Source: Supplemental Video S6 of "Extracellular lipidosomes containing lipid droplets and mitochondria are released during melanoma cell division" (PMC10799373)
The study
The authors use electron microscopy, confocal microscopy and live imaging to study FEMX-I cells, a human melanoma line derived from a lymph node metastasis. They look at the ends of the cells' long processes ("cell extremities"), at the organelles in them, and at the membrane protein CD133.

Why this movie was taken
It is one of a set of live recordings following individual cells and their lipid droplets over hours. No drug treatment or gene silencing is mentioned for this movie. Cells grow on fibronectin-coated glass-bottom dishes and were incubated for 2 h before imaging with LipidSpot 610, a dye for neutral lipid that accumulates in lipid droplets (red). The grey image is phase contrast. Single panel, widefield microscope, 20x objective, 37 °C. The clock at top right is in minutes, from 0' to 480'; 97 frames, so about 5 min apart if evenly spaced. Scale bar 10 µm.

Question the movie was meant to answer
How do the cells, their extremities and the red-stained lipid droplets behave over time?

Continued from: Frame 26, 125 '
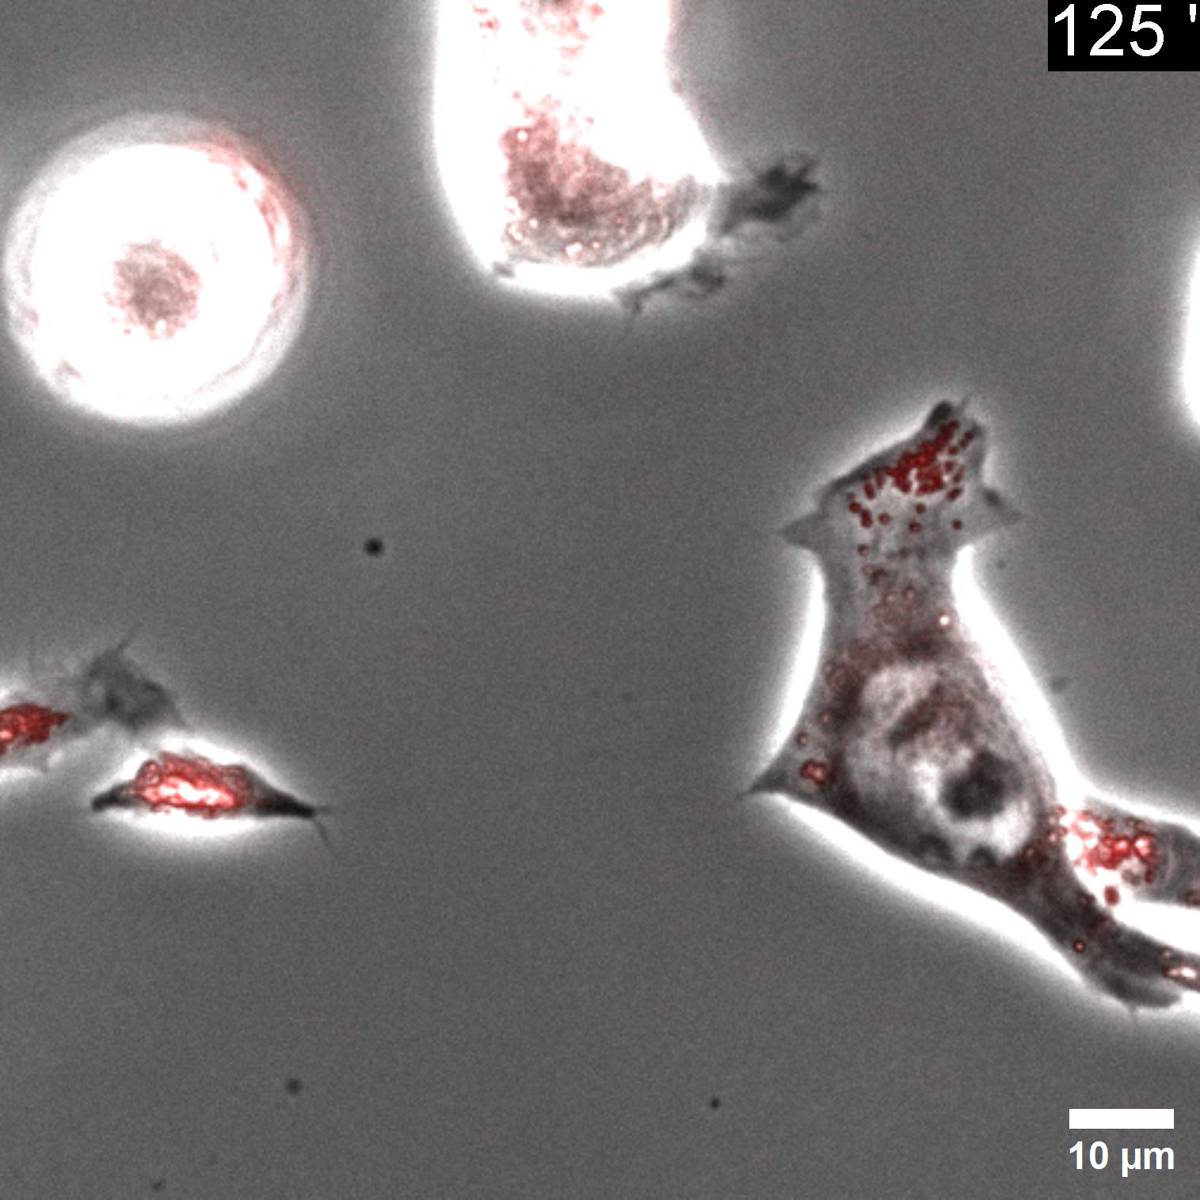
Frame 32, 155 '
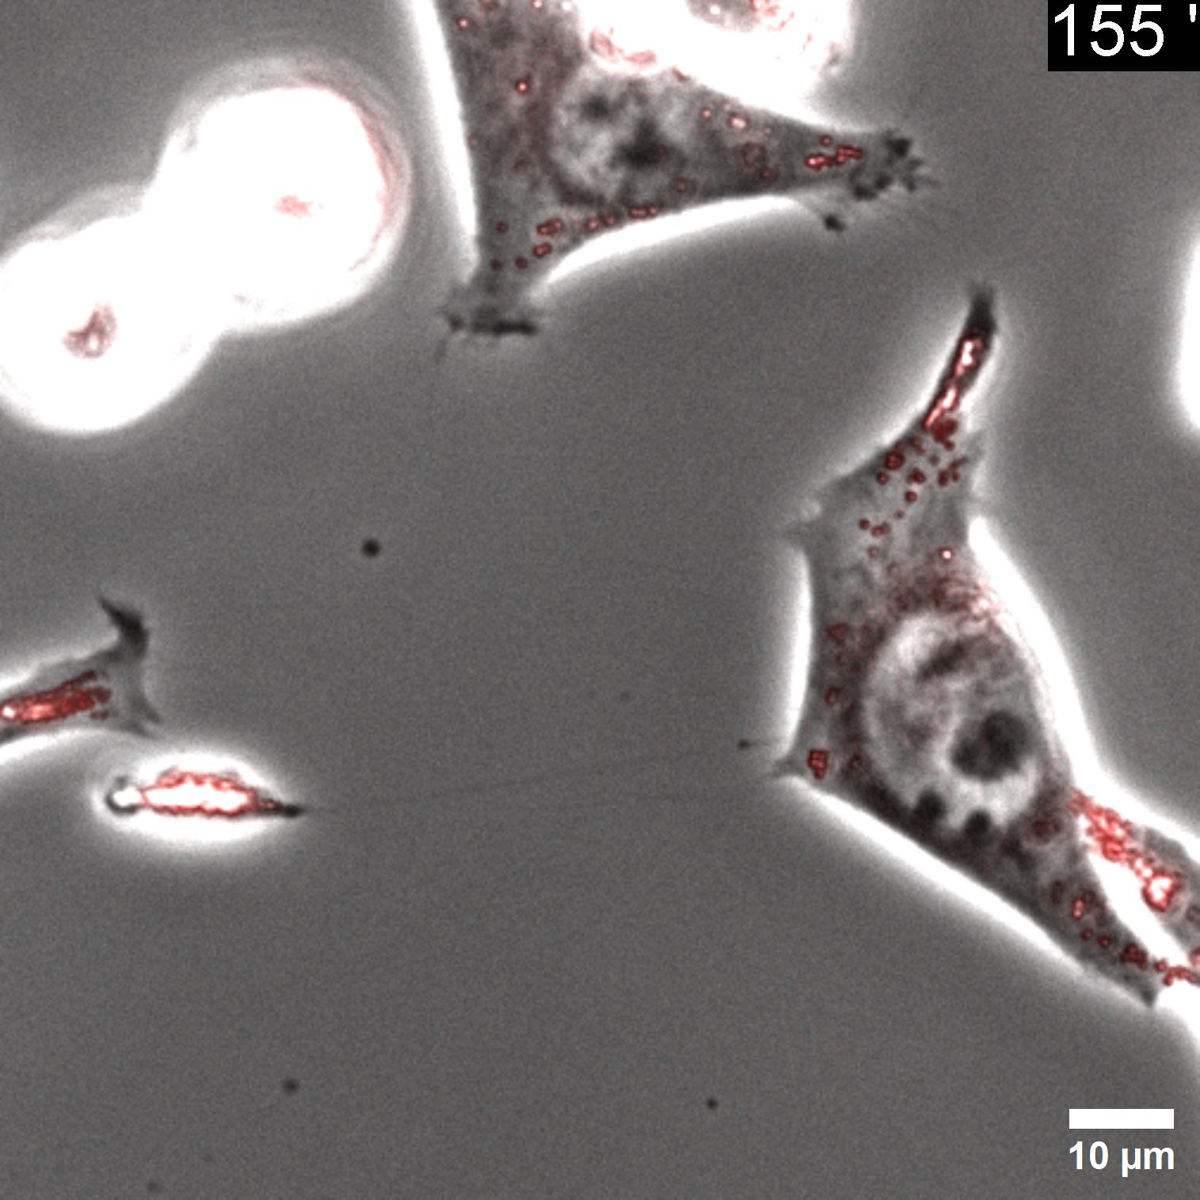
The rounded neighbour is dividing, so its withdrawal by 120' was mitotic rounding, the option left open at 125'. It stays spherical through 145', elongates and furrows by 150', and forms two lobes by 155', consistent with anaphase followed by an actomyosin ring closing. LipidSpot still marks one lobe's outer rim, suggesting uneven droplet inheritance, but phase glare prevents counting.

The cell above flattens by 135', exposing its nucleus. Its lower corner fans out at 135' and 145' but narrows at 140' and 150', as actin-driven protrusion and retraction alternate. Its droplets stay behind these ruffles.

The central cell's upper tip sends out a slender process by 150', about 12 µm beyond its 125' position by 155'. The droplets waiting at its base then file in within 5 minutes, repeating the protrusion-first sequence of the lower corner.

The stranded piece shortens and brightens at 155'. A faint thread toward the central cell can be followed again, so the piece is probably still tethered to the cell that shed it.

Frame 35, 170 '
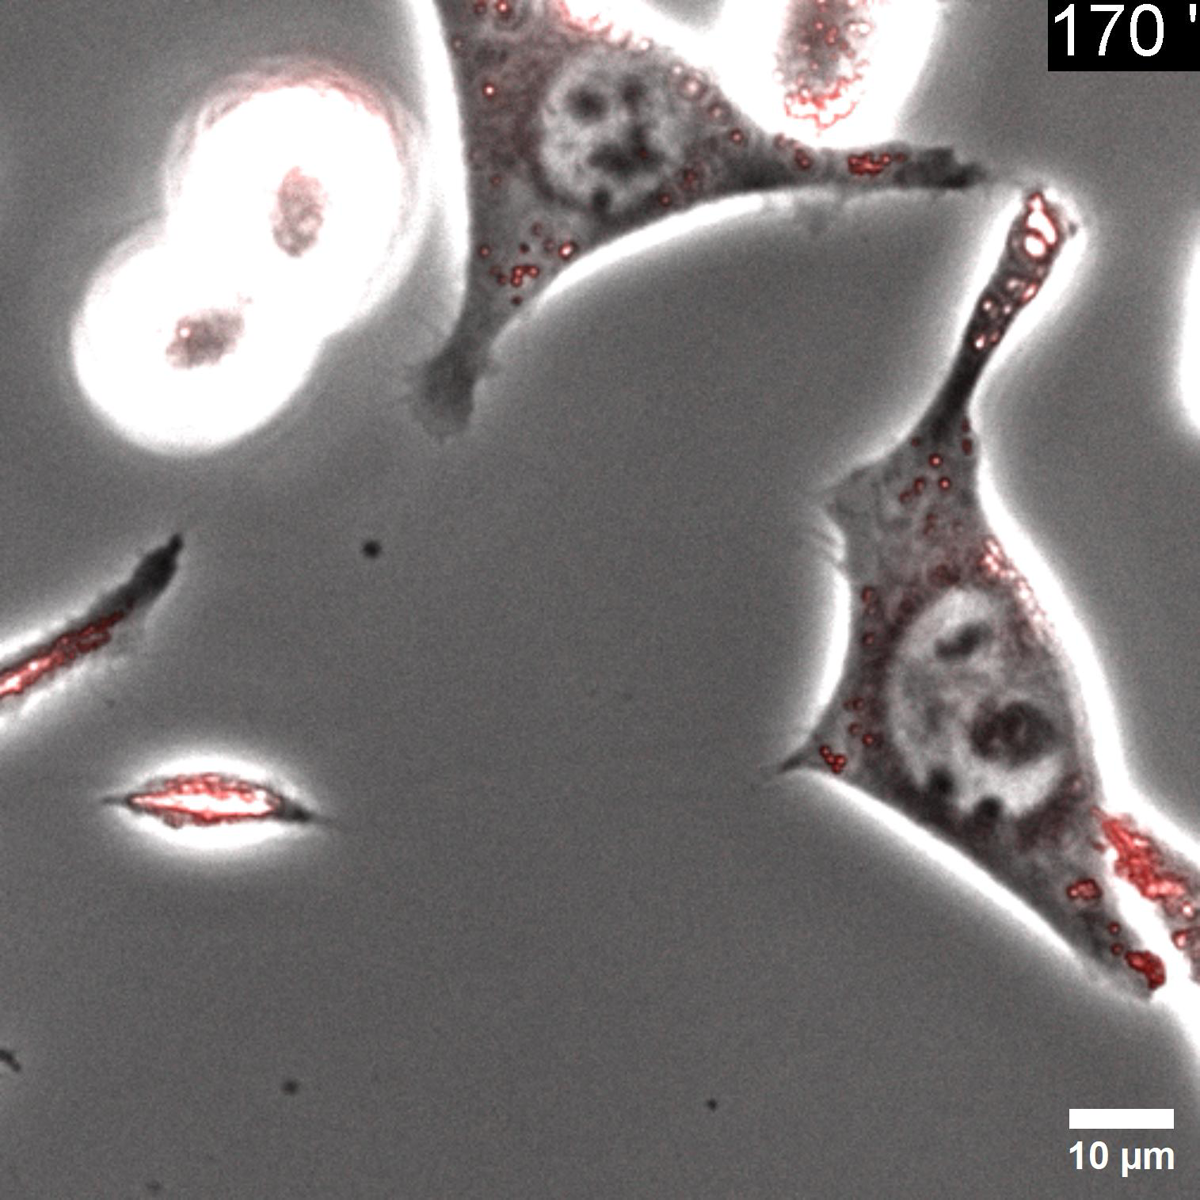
The central cell's two opposite extremities now both load droplets at their ends. The upper process advances another 10 µm or so. By 170', its once droplet-free tip is a rounded, phase-bright swelling packed with LipidSpot signal above a nearly empty neck. Outward transport probably outpaced tip growth, though contraction at the neck could also have squeezed cytoplasm forward. Droplets that were strung along the lower extremity gather into a clump near its end by 165'–170'.

Delivery is not automatic: the cell above spreads a fan about 8 µm beyond its 155' corner, but its droplets stay behind. The cell beside the stranded piece merges its splayed tips into one slender process, with droplets still short of the point.

The daughters stay rounded and in contact, swinging round and drawing closer; abscission cannot be judged. Both show LipidSpot signal, so both probably inherited droplets.

The stranded piece resorbs its knob and tapers at both ends, remaining contractile or protrusive without visibly migrating.

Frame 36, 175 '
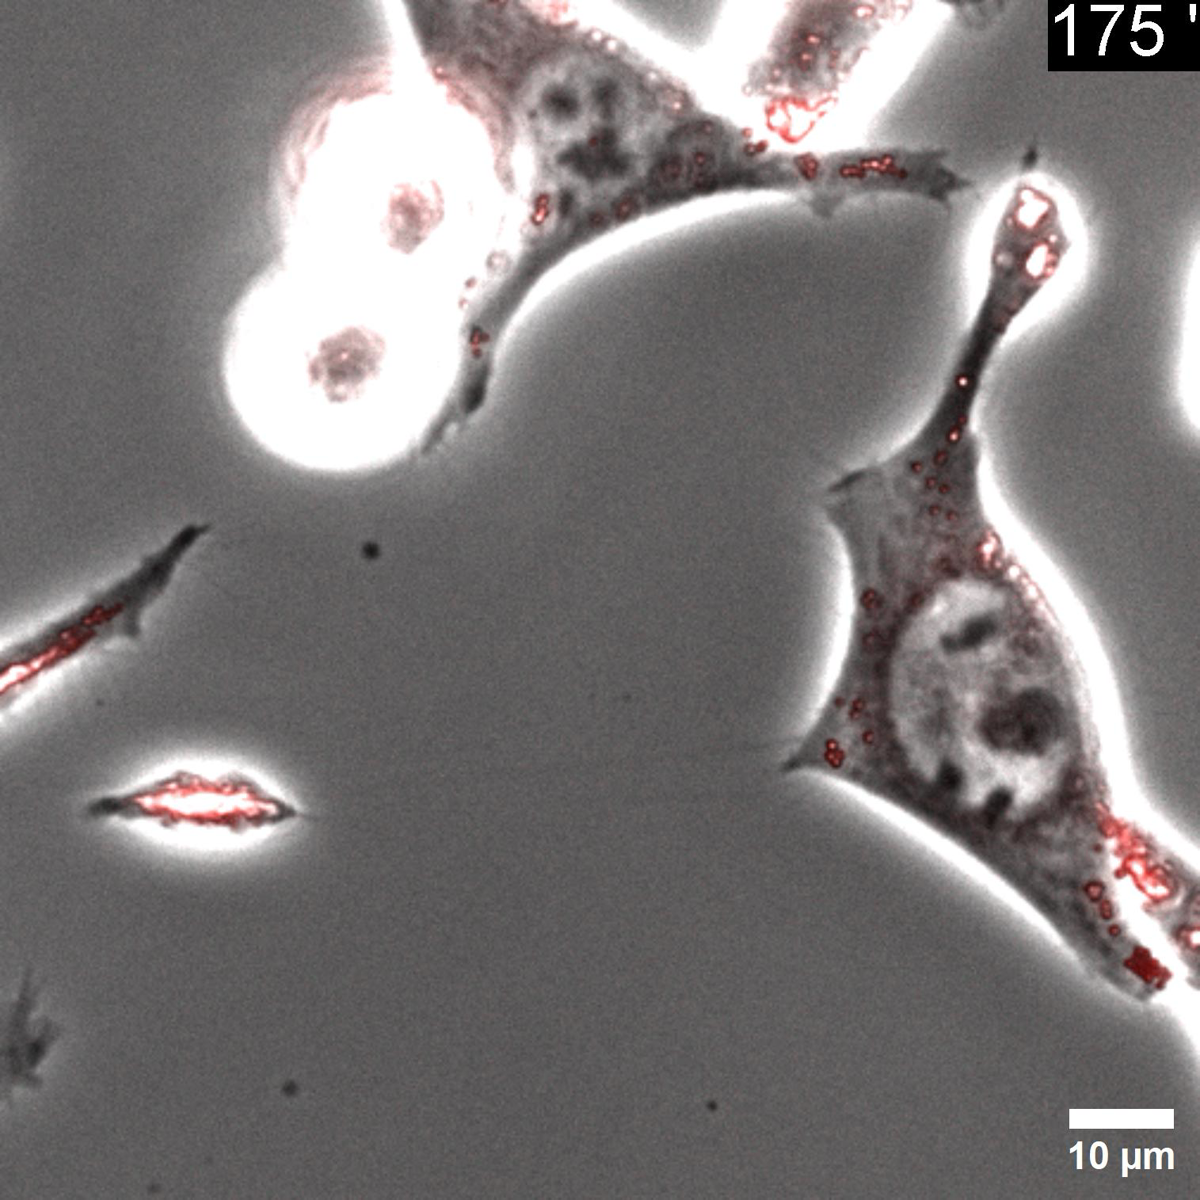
The two daughters have been carried about 11–14 µm as a pair into the cell above. They stay rounded and together, so they are probably still linked by a bridge or adhesion. Post-mitotic cells generally hold the substrate weakly, so the neighbour or retraction fibres could have pulled them.

The cell above loses its lower fan, leaving a slender process curved along the daughters' flank. Its droplets, held behind the fan until 170', now string into the process, roughly 6 µm further on. Protrusion again precedes loading, although contact may have squeezed cytoplasm in, and glare hides part of the edge.

The central cell's upper swelling rounds up, with a thin spike about 3 µm beyond it that could be new protrusion or a strand left by slight retraction. Single droplets now dot the neck, direction unresolved; its lower clump stays near the end.

The stranded piece thickens one tip and shortens the other. Beside it, the slender process advances about 3 µm without its droplets, and a droplet-free ruffle enters below.

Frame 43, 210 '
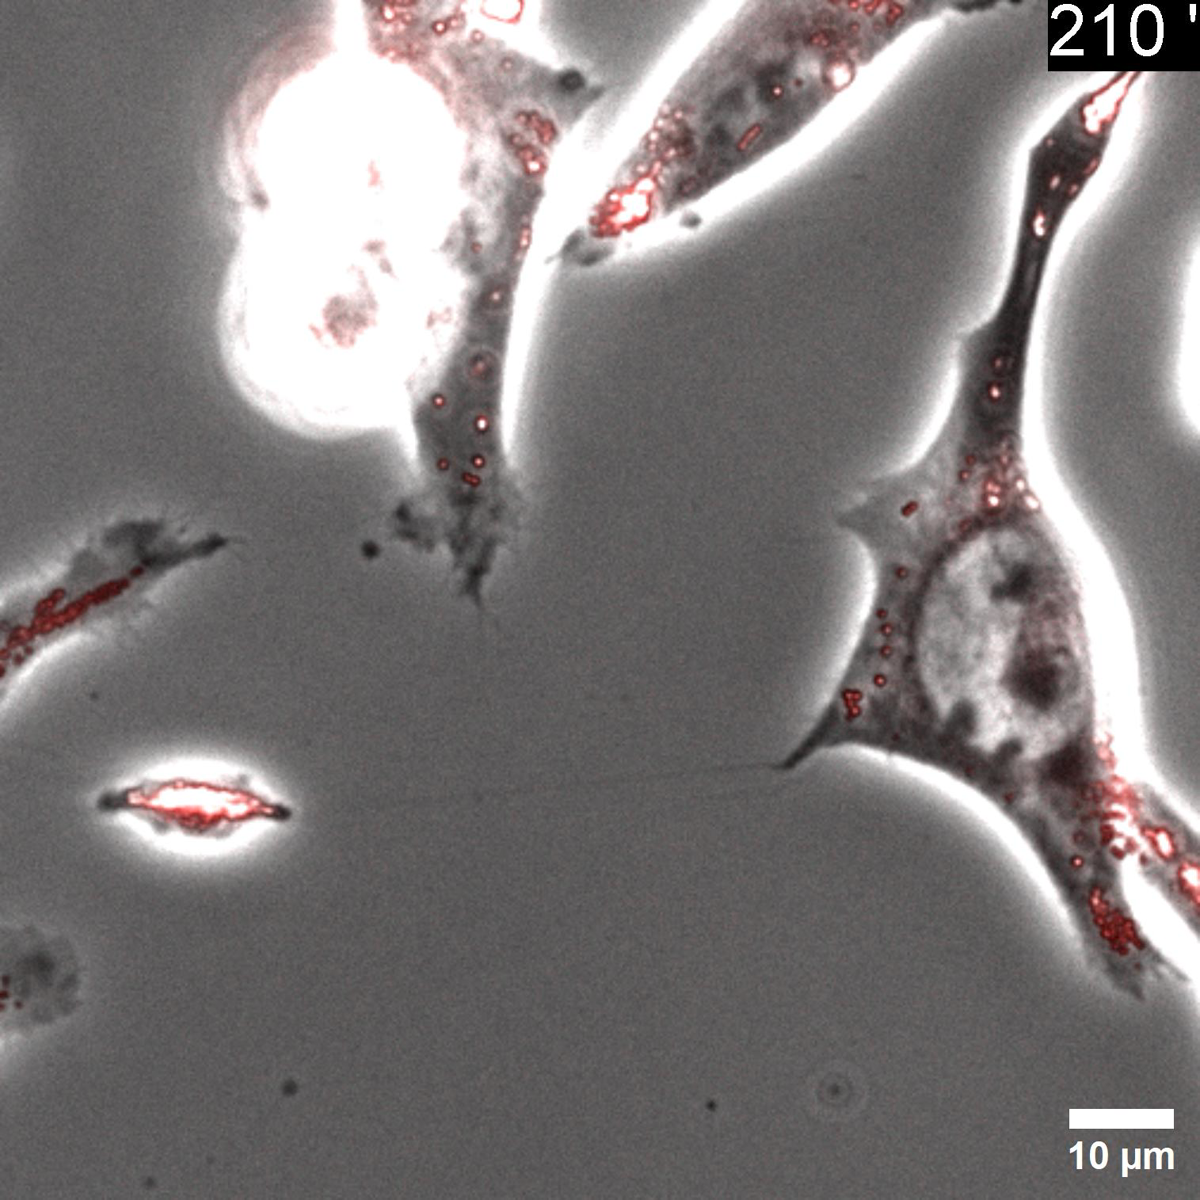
The cell above is redirecting its outgrowth. It sends a fringed fan past the daughters by 185', which broadens by 200', pulls back slightly at 205' and narrows as it re-extends by 210'. One droplet is visible in the fan's base at 190' and about eight by 200', always behind the ruffles, so protrusion again precedes loading. Its side process thins and then vanishes between 205' and 210', probably by adhesion release and recoil; the cell may be reusing that cytoplasm and membrane in the fan.

The central cell's upper spike lengthens, so it was new growth. Droplets string along the process as it reaches far out by 190', bunch in a swelling when it shortens by 200', and spread again on re-extension. This coupling favours cytoplasmic flow, without excluding motors. The nucleus shifts about 6 µm toward this process and the lower clump retreats 4–5 µm, so bias has swung upward.

The daughters stay rounded. A clearer thread runs from the central cell toward the stranded piece, supporting a persistent tether.

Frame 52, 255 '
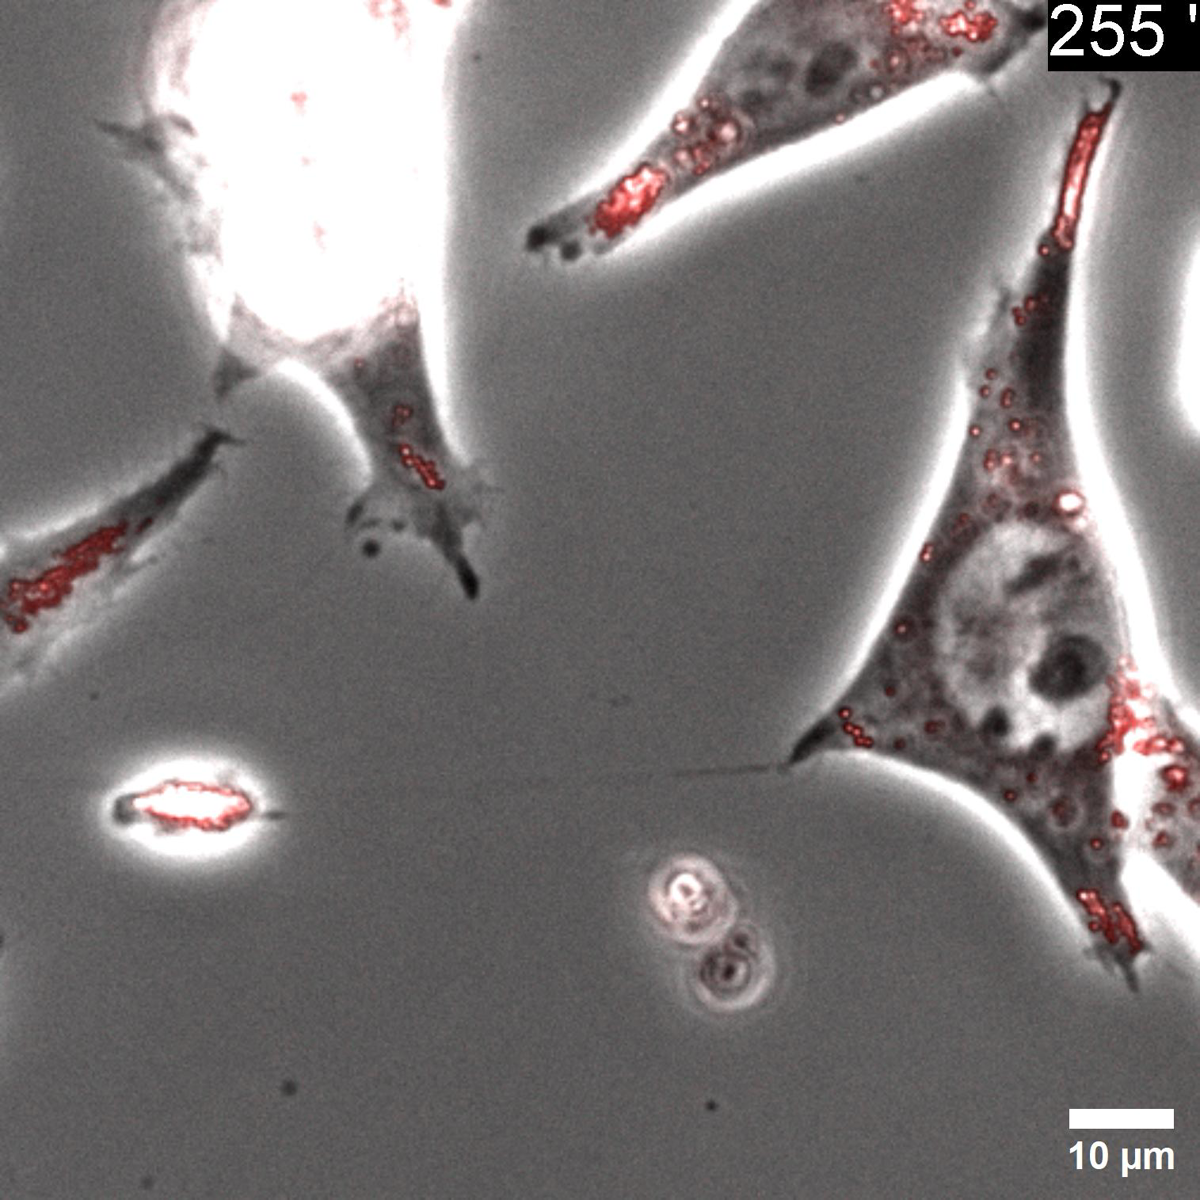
The cell above has turned its fan into a slender process, pushed about 5 µm farther by 220'–225', then lost that gain by 230'. Its scattered droplets form a file along the stalk by 240', as expected for a narrowing tube, perhaps with microtubules guiding them. By 255' a fringed fan reopens around the tip and the droplets bunch behind it, so this extremity alternates between process and fan.

The central cell's upper swelling persists until 230', then draws out into a thin, droplet-filled rod about 12 µm long by 255', its tip nearly droplet-free. Renewed tip traction probably stretched it. The side spike on that flank is resorbed, but the lower clump holds its place, so both loaded ends last.

The daughters' two lobes merge in the glare. New protrusions from 245' may mean they are re-spreading, but could belong to the cell above. The slender process beside the stranded piece advances about 10 µm, its droplets trailing. Below the piece, another process reaches in at 215' and by 225' carries packed droplets to about 10 µm behind its thin tip, but withdraws almost out of view by 235'.

